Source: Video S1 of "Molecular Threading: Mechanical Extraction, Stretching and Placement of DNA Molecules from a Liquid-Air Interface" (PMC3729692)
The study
The authors develop a cell-free method in which the tip of a pulled-glass micro-needle, coated with PMMA so that it binds DNA and repels liquid, is dipped into a droplet of DNA in buffer and withdrawn, drawing DNA into the air. The DNA can then be laid on a dry substrate. A "thread" means one or more DNA strands attached to the needle.

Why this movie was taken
To watch a thread directly while it is manipulated between needle and droplet. It is a single light-microscopy view of a multi-strand thread large enough to be visible this way; colours are not described as molecular markers. The tapered object entering from the right is consistent with the micro-needle, and the large curved edge with the droplet surface, but the frames carry no labels. The DNA type, viewing camera, frame interval, playback speed and scale are not given for this movie.

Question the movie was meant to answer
How does a thread held between needle and droplet behave, and how is it oriented relative to the droplet surface, during manipulation?

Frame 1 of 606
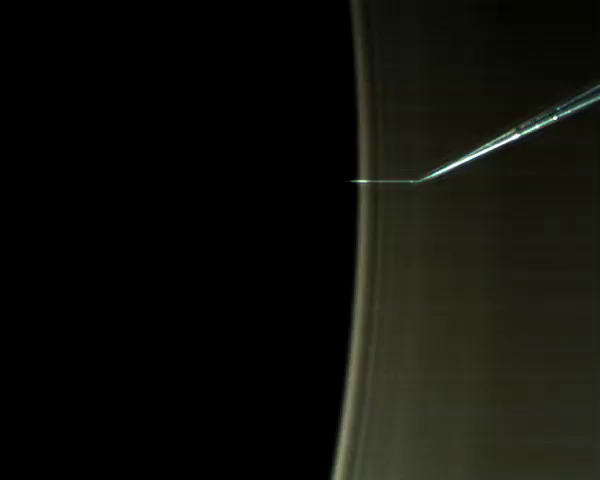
A multi-strand DNA thread appears to be held in air under tension, anchored at one end to the PMMA-coated needle tip and at the other to the droplet it was drawn from. No cells or enzymes are involved: the behaviour comes from DNA as a polymer, its adhesion to PMMA, and the forces at the liquid-air interface. DNA in solution is a loose, thermally bent coil. In molecular combing, a passing meniscus pulls tethered DNA straight with a force acting locally, roughly perpendicular to the interface. Here the needle withdraws the DNA instead, and the surface probably supplies a similar force where the thread emerges.

The thread already spans the gap as a straight line with no sag, which fits a taut state, although one frame cannot measure tension. It leaves the tip at a clear angle to the needle's axis and meets the droplet surface nearly at a right angle, so the needle's axis is not setting its direction. The bright stretch beyond the droplet edge could be a reflection or thread inside the liquid.

The test is what happens when the needle moves. If the foot of the thread can slide along the surface, the thread should stay near perpendicular; if it is pinned, it should tilt.

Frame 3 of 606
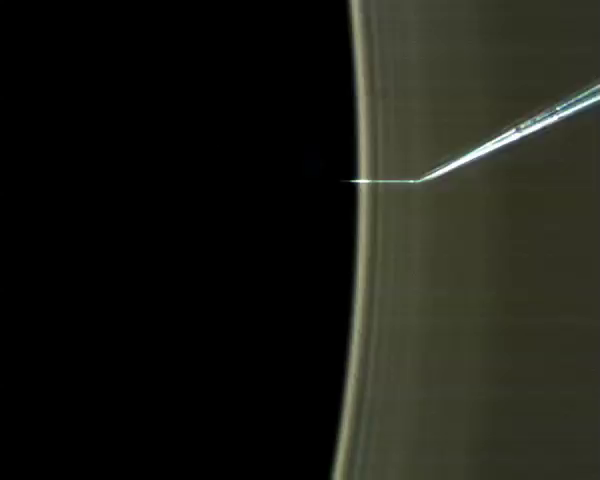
The DNA thread did not visibly change over these two frames: it still runs straight from the needle tip to the droplet, with the same free length, the same attachment points and the same near-perpendicular meeting with the surface. The whole scene brightened, droplet and needle included, so the brighter thread should not be read as more DNA being drawn out.

With the needle still, this is a baseline in which the bonds to the PMMA and the hold at the droplet are at least not visibly giving way. It cannot separate a sliding foot from a pinned one, because either would look the same until the needle moves. Nor does it show whether strands are slowly feeding out of the liquid, since slip at the surface without a change in the gap would leave no trace here.

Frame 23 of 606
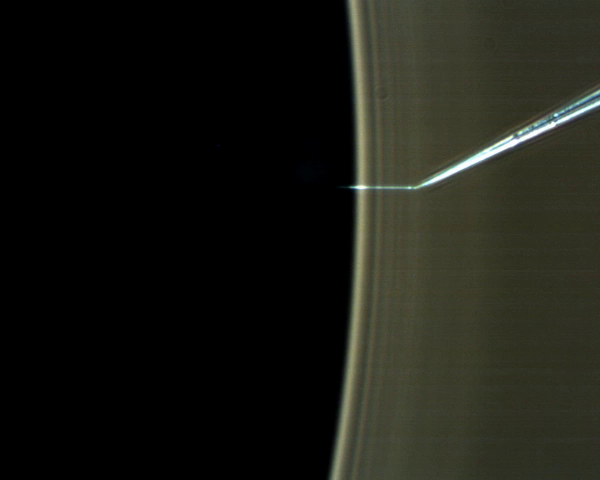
The DNA thread now passes its first small test: its foot slides along the droplet surface instead of staying pinned. The needle holds still for most of the interval, then the tip moves along the droplet edge by about a tenth of the thread's free length. The foot moves with it by nearly the same amount, and the thread stays straight, almost unchanged in length and close to perpendicular. A pinned foot would have tilted the thread by roughly six degrees, and no such tilt or lag appears. The droplet edge does not make the same shift, so a moving camera view is unlikely to explain this.

Underneath, tension probably pulls the foot toward the shortest path between tip and surface. A liquid interface offers little resistance to sideways movement, unlike a solid where DNA sticks, so the foot can follow. The submerged DNA must drag through buffer, but too weakly at this speed to show. A larger or faster move would be a stronger test.

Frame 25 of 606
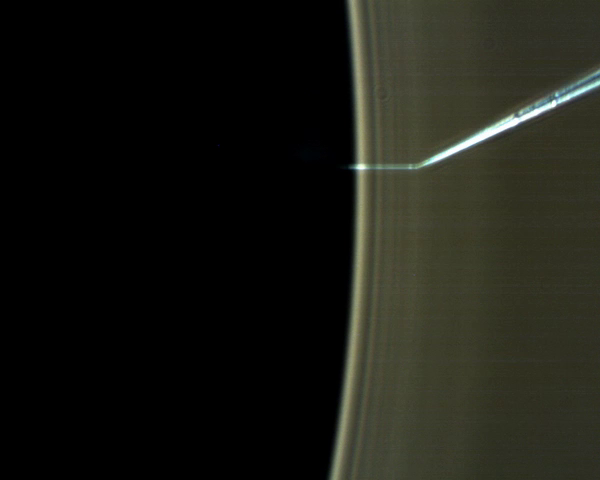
The DNA thread passes a stronger version of the sliding test. The needle tip jumps along the droplet edge by over a third of the thread's free length within two frames, and it is still moving at the end, because both needle and thread are smeared along the direction of travel. The foot has shifted just as far, and the thread is straight and still near perpendicular. A pinned foot would have tilted it by about 20 degrees, so lasting anchorage at the surface is now very unlikely. The foot keeps up while the motion is under way, so any viscous lag must be small.

The free length changes by only a few percent, so the DNA followed by sliding sideways rather than by paying out a longer slanted span. The bonds to PMMA visibly hold through the jump. Tension pulling toward the shortest path probably still drives this. Because the droplet edge is almost straight here, the thread could be either keeping a fixed direction or tracking the local normal; moving to where the edge curves would separate these.

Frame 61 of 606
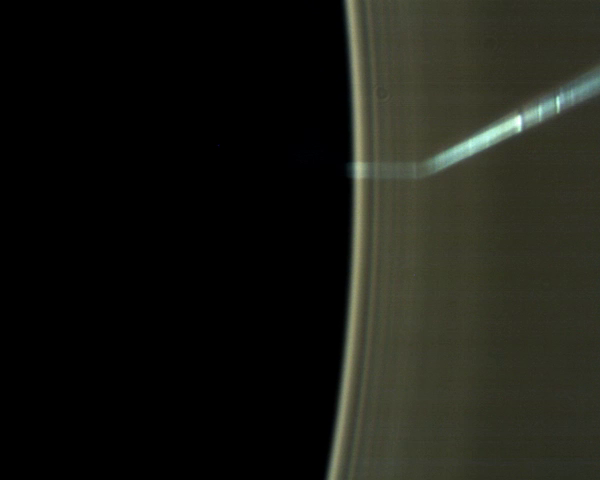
The DNA thread now appears to track the local surface normal instead of keeping a fixed direction, the distinction left open earlier. The needle carries it a little over two free lengths along the droplet to where the edge curves away, then back almost to its start. At the far end the thread leans about five degrees, foot trailing, which roughly matches the turn of the edge there. A lagging foot would lean the same way, but the lean remains while the needle is almost stationary and begins to reverse. On return, the thread regains its original direction.

The broad, faint thread is motion blur, not strands splaying; foot and tip smear by similar amounts, so they move at nearly the same speed. Tension probably slides the foot until no sideways pull remains, which happens at the normal. The span lengthens by roughly a tenth at the far end yet stays straight, so DNA probably stretches or feeds from the liquid; the frames cannot say which. The attachment to the PMMA visibly survives.

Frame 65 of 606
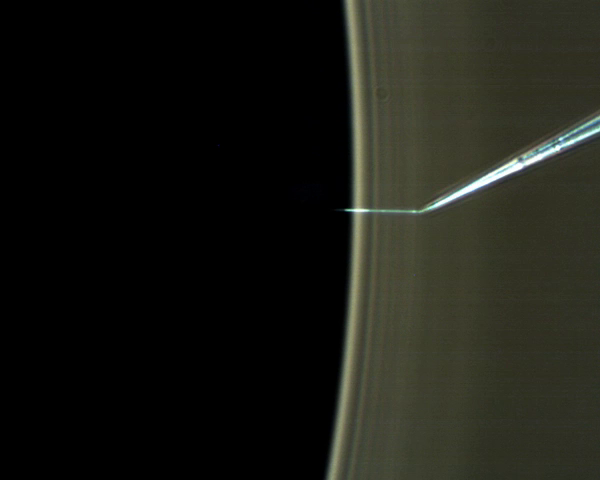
The DNA thread comes to rest with the needle, and its foot shows no sign of overshooting or creeping afterward. The needle carries it along the droplet by about two-thirds of its free length, slowing through the interval and almost stopping over the last frame step. Tip and foot cover nearly the same distance, and the free length stays the same to within a few percent. The thread stops straight and within a couple of degrees of the local normal.

A stop tests the foot differently from a start: a foot held back by slow drag should keep sliding after the tip halts, and none of that is visible. Drag from the buffer probably damps any swing, while tension recentres the foot faster than the frames can resolve.

At rest the DNA is again one narrow line, which supports the earlier reading of the broad, faint thread as motion blur. Its renewed brightness is not evidence of added DNA. The hold on the PMMA tip visibly survives.

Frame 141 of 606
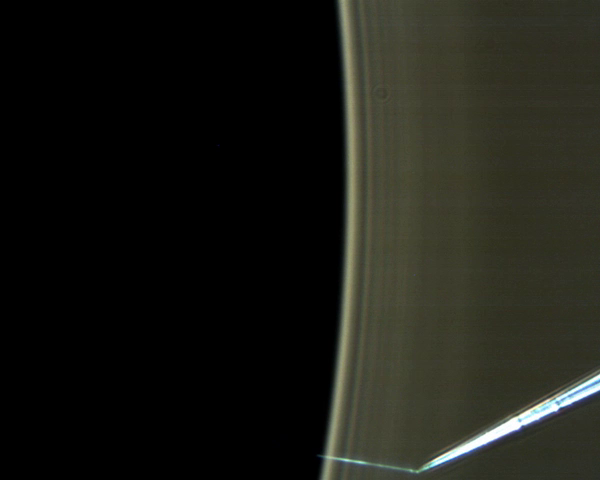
The DNA thread now gives the strongest evidence yet that it settles along the local surface normal. The needle carries it over four starting free lengths along the droplet, in uneven moves, then holds still where the edge curves away. The lean grows along the route to about nine degrees, close to the turn of the edge, and persists during the hold. Drag on the foot should have relaxed by then, so curvature explains the lean better.

The free length grows by roughly 40%, yet the DNA stays straight and attached to the PMMA. The gap widens mostly because the edge curves away, and partly because the droplet surface recedes slowly and steadily, probably by evaporation. Duplex DNA can be overstretched by up to about 70% at 60-70 pN (PMC4081069), and combing meniscus forces were estimated at about 160 pN (PMC4726065), so stretching cannot be ruled out on force alone. If the surface already pulled this thread with a nearly constant force, though, a longer gap would probably be met by strands feeding out of the liquid. The fainter thread may simply scatter light differently at this angle; it does not show strand loss.

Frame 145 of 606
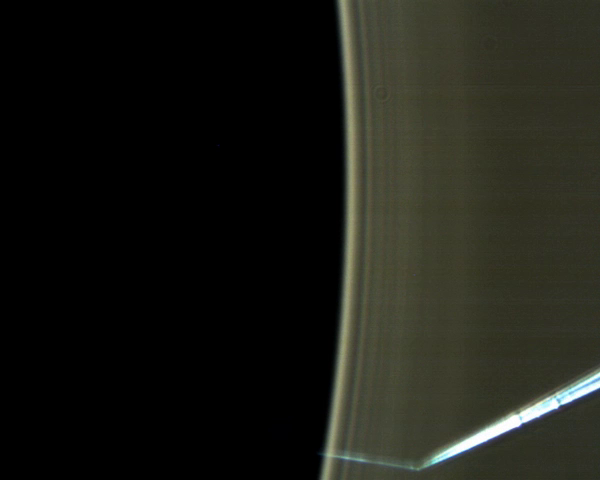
The DNA thread keeps its tilted, near-normal orientation as the needle ends its hold and starts back along the droplet. The tip moves only about 3% of the thread's present free length, almost all of it in the last two frames, and the foot shifts by a similar amount. The thread still leans about nine degrees, and its length and its hold on the PMMA look unchanged.

Reversal is a useful test because the earlier lean had the foot trailing the tip. If the foot were now stuck or dragging, the lean should shrink by up to about two degrees; no such change is clear, although a step this small sits near the measurement limit. This weakly supports tension sliding the foot back to the local normal. The thread is fainter and broader, and the needle is smeared too, so motion during the exposure explains this better than strands separating or detaching. A longer return will show whether the extra length shortens again.

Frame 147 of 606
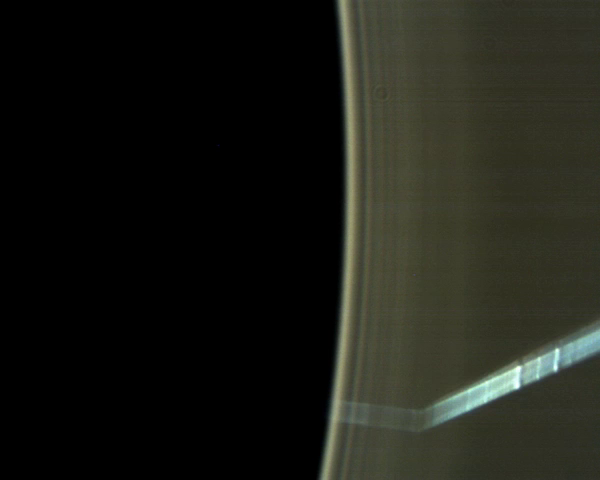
The DNA thread keeps up with a fast return: the needle carries it back along the droplet by about half its free length in two frames, and the foot covers nearly the same distance. A pinned foot would have swung the lean to roughly 20 degrees the other way. Instead it eases from about nine degrees to about six, roughly as the edge straightens. A slight lag would reduce the lean too, so this pair alone cannot exclude one.

The broad, pale band is the moving thread smeared during exposure, since the needle is drawn out similarly. The smear is about as wide at the foot as at the tip, so both ends move at nearly the same speed even within one exposure. Tension probably slides the foot across the liquid against weak drag.

The span seems a few percent shorter without visible sag, so the DNA may be recoiling or slipping back into the droplet, but blur makes that uncertain.

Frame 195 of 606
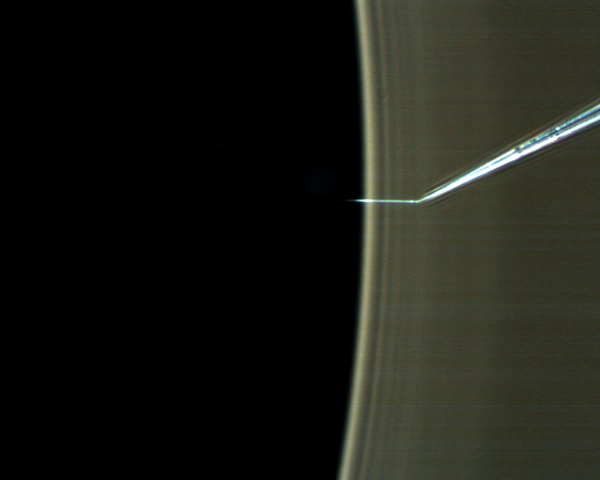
The DNA thread now shortens without going slack, answering whether the added length could be given back. On the return along the droplet, the free span falls by almost a fifth as the edge bulges nearer the needle's path. The lean fades from about six degrees to about one, matching the local normal again. The needle then holds still, and over the last ten or so frames the droplet edge advances on it, shortening the span by nearly another third.

The DNA stays straight throughout, so it is not a fixed-length tether. Probably the liquid takes in the newly covered DNA, where it can relax toward coils, while the surface keeps pulling on what remains in air. Elastic recoil may contribute, but a loss of about 40% in total is large for recoil alone.

The advance is sudden and nearly uniform along the edge, suggesting the droplet was moved or refilled. It is a separate event from the slow, steady recession, which continues while the needle rests and still fits evaporation.

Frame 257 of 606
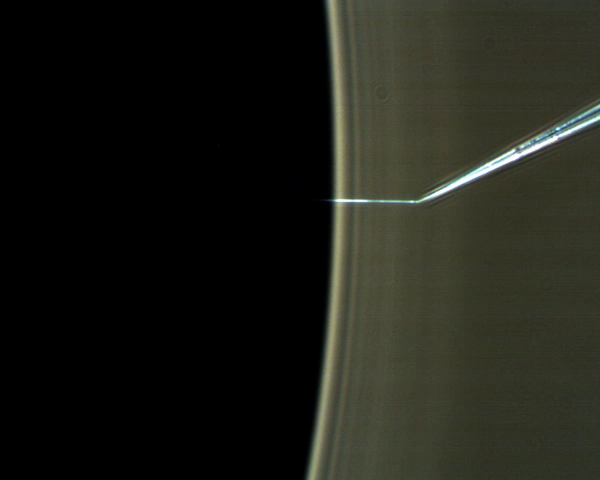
The DNA thread is taken into the liquid and drawn back out while its needle end stays still. The droplet surface first advances until the free span is about half its previous length, then retreats in bursts, fastest at the start and with a pause near the end. The span reaches about three times its minimum, close to its earlier maximum, while staying straight, near-perpendicular and attached to the PMMA.

Growing this much by elastic stretch is implausible, since duplex DNA overstretches by at most about 70% near 60-70 pN (PMC4081069). Strands therefore probably feed out through the surface, which keeps the exposed part taut. A brighter segment appears next to the foot as the liquid withdraws, but it should not be read as a thicker bundle of newly emerged DNA: its outer limit lay at nearly the same distance from the tip during the earlier moves as well, whatever the span. Fixed lighting explains that better, so the segment does not tell feeding from stretching.

The edge keeps nearly the same shape as it moves, so the advance and retreat probably reflect droplet displacement or pumping, not evaporation.

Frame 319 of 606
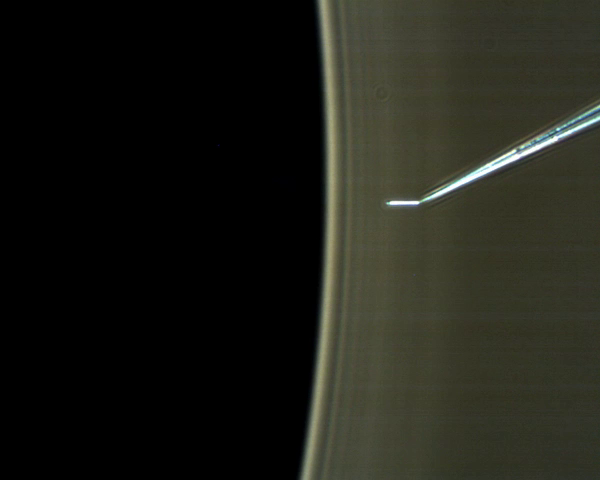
The DNA thread loses its hold on the droplet, while its bond to the PMMA tip survives. Until the break the droplet surface retreats in bursts and the straight span grows by about 40%. The bright segment becomes stranded partway along the thread, with dimmer DNA between it and the foot, which fits fixed lighting rather than a marked stretch of strands. Over the last few frames before the break, around frames 295 to 299, the foot brightens and thickens into a short knot.

The connection is lost between frames 299 and 301, leaving a thicker, brighter rod about a third as long as the last span. Either the strands pulled out of the liquid or they broke; the instant itself is not shown, although a knot of strands gathering at the foot would suit pulling out. Once tension was lost, the DNA probably recoiled, with capillarity in any wet film compacting the strands.

The rod then shortens by about another sixth, perhaps as it dries, and swings within a range of about eight degrees about its anchor, some of this while the droplet hardly moves. It is stiff enough not to sag but no longer held in line by the surface. The droplet advances again without touching it. The rod's direction no longer tests alignment.

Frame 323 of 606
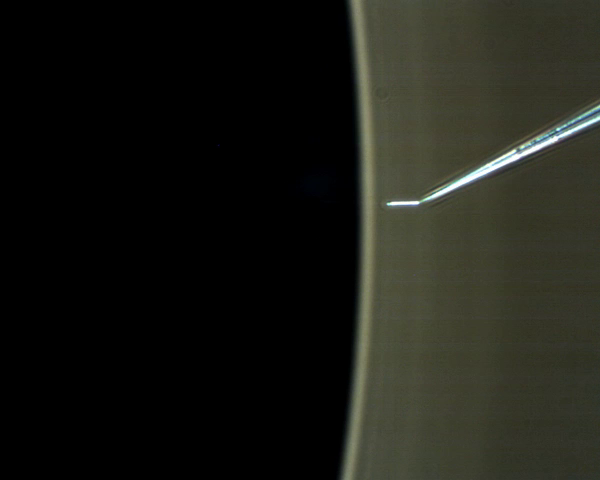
The detached DNA rod stays collapsed and attached to the PMMA tip as the droplet surface approaches, and the two have not yet rejoined. The liquid advances at a steady pace by a little over one rod length, leaving an air gap of roughly a third of a rod length. The rod neither lengthens nor shortens, so its recoil was already over. It also does not visibly extend toward the liquid, so any pull across the gap is too weak to draw strands out. The surface force proposed earlier probably needs direct contact with liquid.

The free end swings aside by two to three degrees and partly returns, while the rod stays straight. Air pushed by the moving droplet could contribute, but the rod swung further earlier, even while the droplet was nearly still, so ordinary air currents or needle vibration on a free end explain it as well. The rigid form fits strands stuck together in a partly dried bundle, though the frames do not show its water content. Contact would test whether the liquid can rewet it and take hold again.

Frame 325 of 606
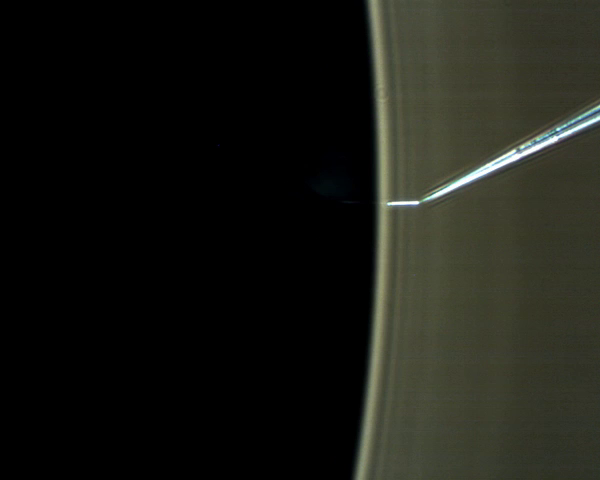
The detached DNA rod now lies at the visible droplet edge, but the liquid has probably not yet touched it. The surface closes the remaining apparent gap almost entirely, slowing a little as it comes, and its blurred rim just overlaps the rod's free end. The rod keeps its length, thickness, direction and attachment to the PMMA tip, so it is neither visibly bent by the liquid nor drawn into it.

The faint streak inside the droplet, in line with the rod, is probably the rod's mirror image in the liquid surface, since it brightens and moves toward the rod as the surface approaches. An object and its image should meet at contact, and most of a rod length still separates them. The blurred rim therefore probably overlaps the rod only in projection, and the streak is not good evidence of submerged DNA.

Once the image reaches the rod, buffer should begin wetting its end and loosening the packed strands. Retreat of the surface would then test attachment: a regained hold should draw out a new thread.

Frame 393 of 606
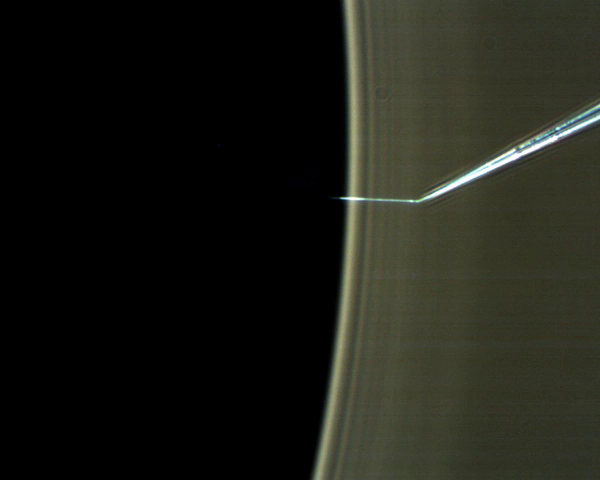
The droplet captures the DNA rod abruptly and then draws out a new thread, as the retreat test predicted. For about six frames the rod keeps its length and thickness while its outline overlaps the droplet rim and its reflection closes on its free end. Once the two meet, the bright rod is gone within two frames, by about frame 333, leaving a thin strand at the foot. Wetting and loosening of the packed DNA, or its uptake into the liquid, is therefore fast once contact is made. The surface comes almost to the needle tip, pauses, then retreats, mostly within about a dozen frames and slowly after that. It leaves a straight span a little over twice the rod's length that still reaches the PMMA.

The new DNA thread is thinner and dimmer than the rod and resembles the thread before the break, and no rigid stub persists. Buffer probably freed the strands, letting them entangle with dissolved DNA and be drawn taut by the surface. Fresh DNA binding to the wetted tip could also contribute. Loss and recapture therefore look reversible at the droplet end.

Late in the interval the thread's lean rises from about one to two degrees while the needle holds still. The droplet's bulge shifts the same way and the local normal turns equally, so the thread again tracks the normal.

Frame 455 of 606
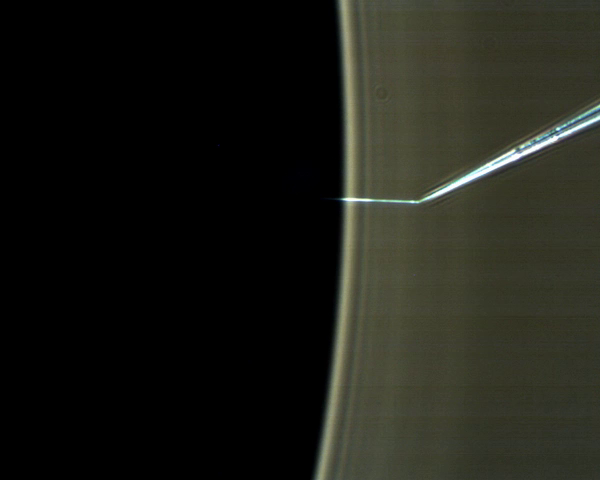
The recaptured DNA thread clearly follows the local surface normal again, now with the droplet moved and the needle still. The droplet's bulge slides along past the thread, then returns mostly within about ten frames. As sloping surface comes opposite the tip, the thread's lean grows from about two degrees to about seven, matching the local turn of the edge to within a fraction of a degree, then falls back to about two on the return.

If the surface carried the foot with it, the displacement, judged from the edge's curvature at over two free lengths, would have tilted the DNA far more. The foot shifts only about a tenth of one free length, so it probably slips across the passing liquid. Drag could add a little lean, but the lean persists while the droplet barely moves.

The span lengthens by roughly a fifth to a quarter, then mostly shortens without sagging, so strands probably feed out and back, with some elastic stretch possible. Both attachments visibly hold.

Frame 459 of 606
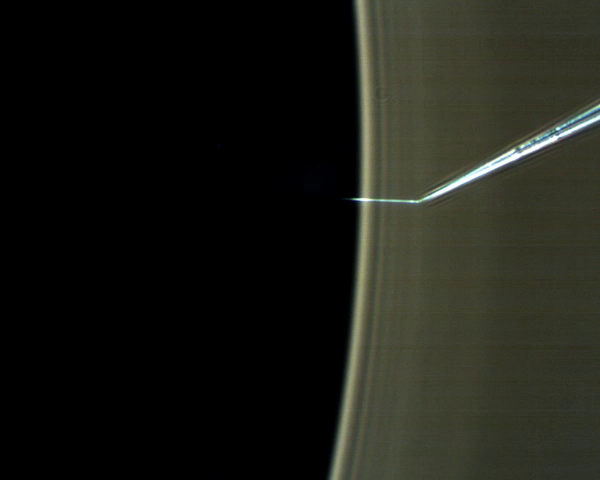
The droplet takes part of the DNA thread back, this time from the side of its foot. With the needle still, the surface advances on the tip, slowing as it goes. The free span shortens by roughly a quarter, yet it stays straight without slack, keeps its lean of about two degrees and remains on the PMMA. An almost head-on approach barely turns the local normal, so little sideways sliding is expected and none is clear.

The liquid probably swallowed the DNA nearest the foot while surface tension kept the rest taut, mirroring the earlier feeding out, though some elastic recoil could share in the shortening. The bright segment next to the foot is largely covered, but it cannot settle this: its outer limit has stayed in the same place since before the thread was lost and recaptured, so it is probably fixed lighting rather than a mark on the strands. The streak inside the droplet moves with the surface, which fits a reflection but does not exclude submerged thread.

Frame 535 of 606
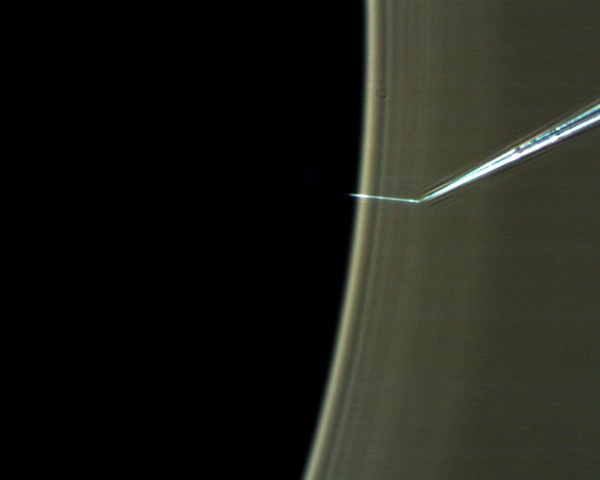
The DNA thread leans first one way and then the other as the droplet is carried past it, so it follows the local normal on both sides of the bulge. With the needle still, the foot passes through square-on and reaches about eight degrees to one side as sloping surface comes opposite the tip. It then swings to between five and six degrees on the other side, mostly within the last fourteen or so frames. Each lean matches the local turn of the edge, ruling out a fixed bias from the needle.

Even in the fastest part of the return, the lean departs from the local normal by no more than about one degree. Partway through, it still points opposite to the surface's travel; strong drag would have erased or reversed it, so tension slipping the foot toward the shortest path fits better. The bulge sweeps several free lengths while the foot shifts only about a fifth to a quarter of one in the swing.

The span shortens by about a seventh, grows by roughly 40% at the far lean, shortens by about a quarter as the bulge passes, and ends slightly longer than it began, always straight. DNA probably enters and leaves the liquid at the foot, with some elastic stretch possible. Both attachments visibly hold.

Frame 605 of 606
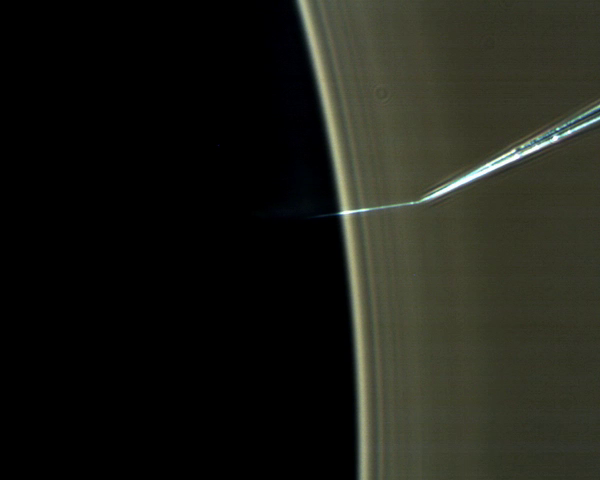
The DNA thread ends as it has behaved throughout, with its foot free to slide and its direction set by the local droplet surface. With the needle still, the droplet first travels far enough to raise the lean from about five to nine degrees. It then reverses, sweeping its bulge past the thread; the lean falls to zero and rebuilds to about eight degrees on the other side.

The zero comes just as the bulge lies opposite the tip, while the surface is moving. Strong drag would shift that crossing, so drag must be weak at this speed. Tension probably slips the foot across the liquid until no sideways pull remains.

The span grows by roughly a quarter, shrinks by about as much, then regains about 40%, always straight. DNA probably leaves and re-enters the liquid at the foot, with some stretching possible. The hold on the PMMA survives, but the frames cannot show how many strands carry the load.

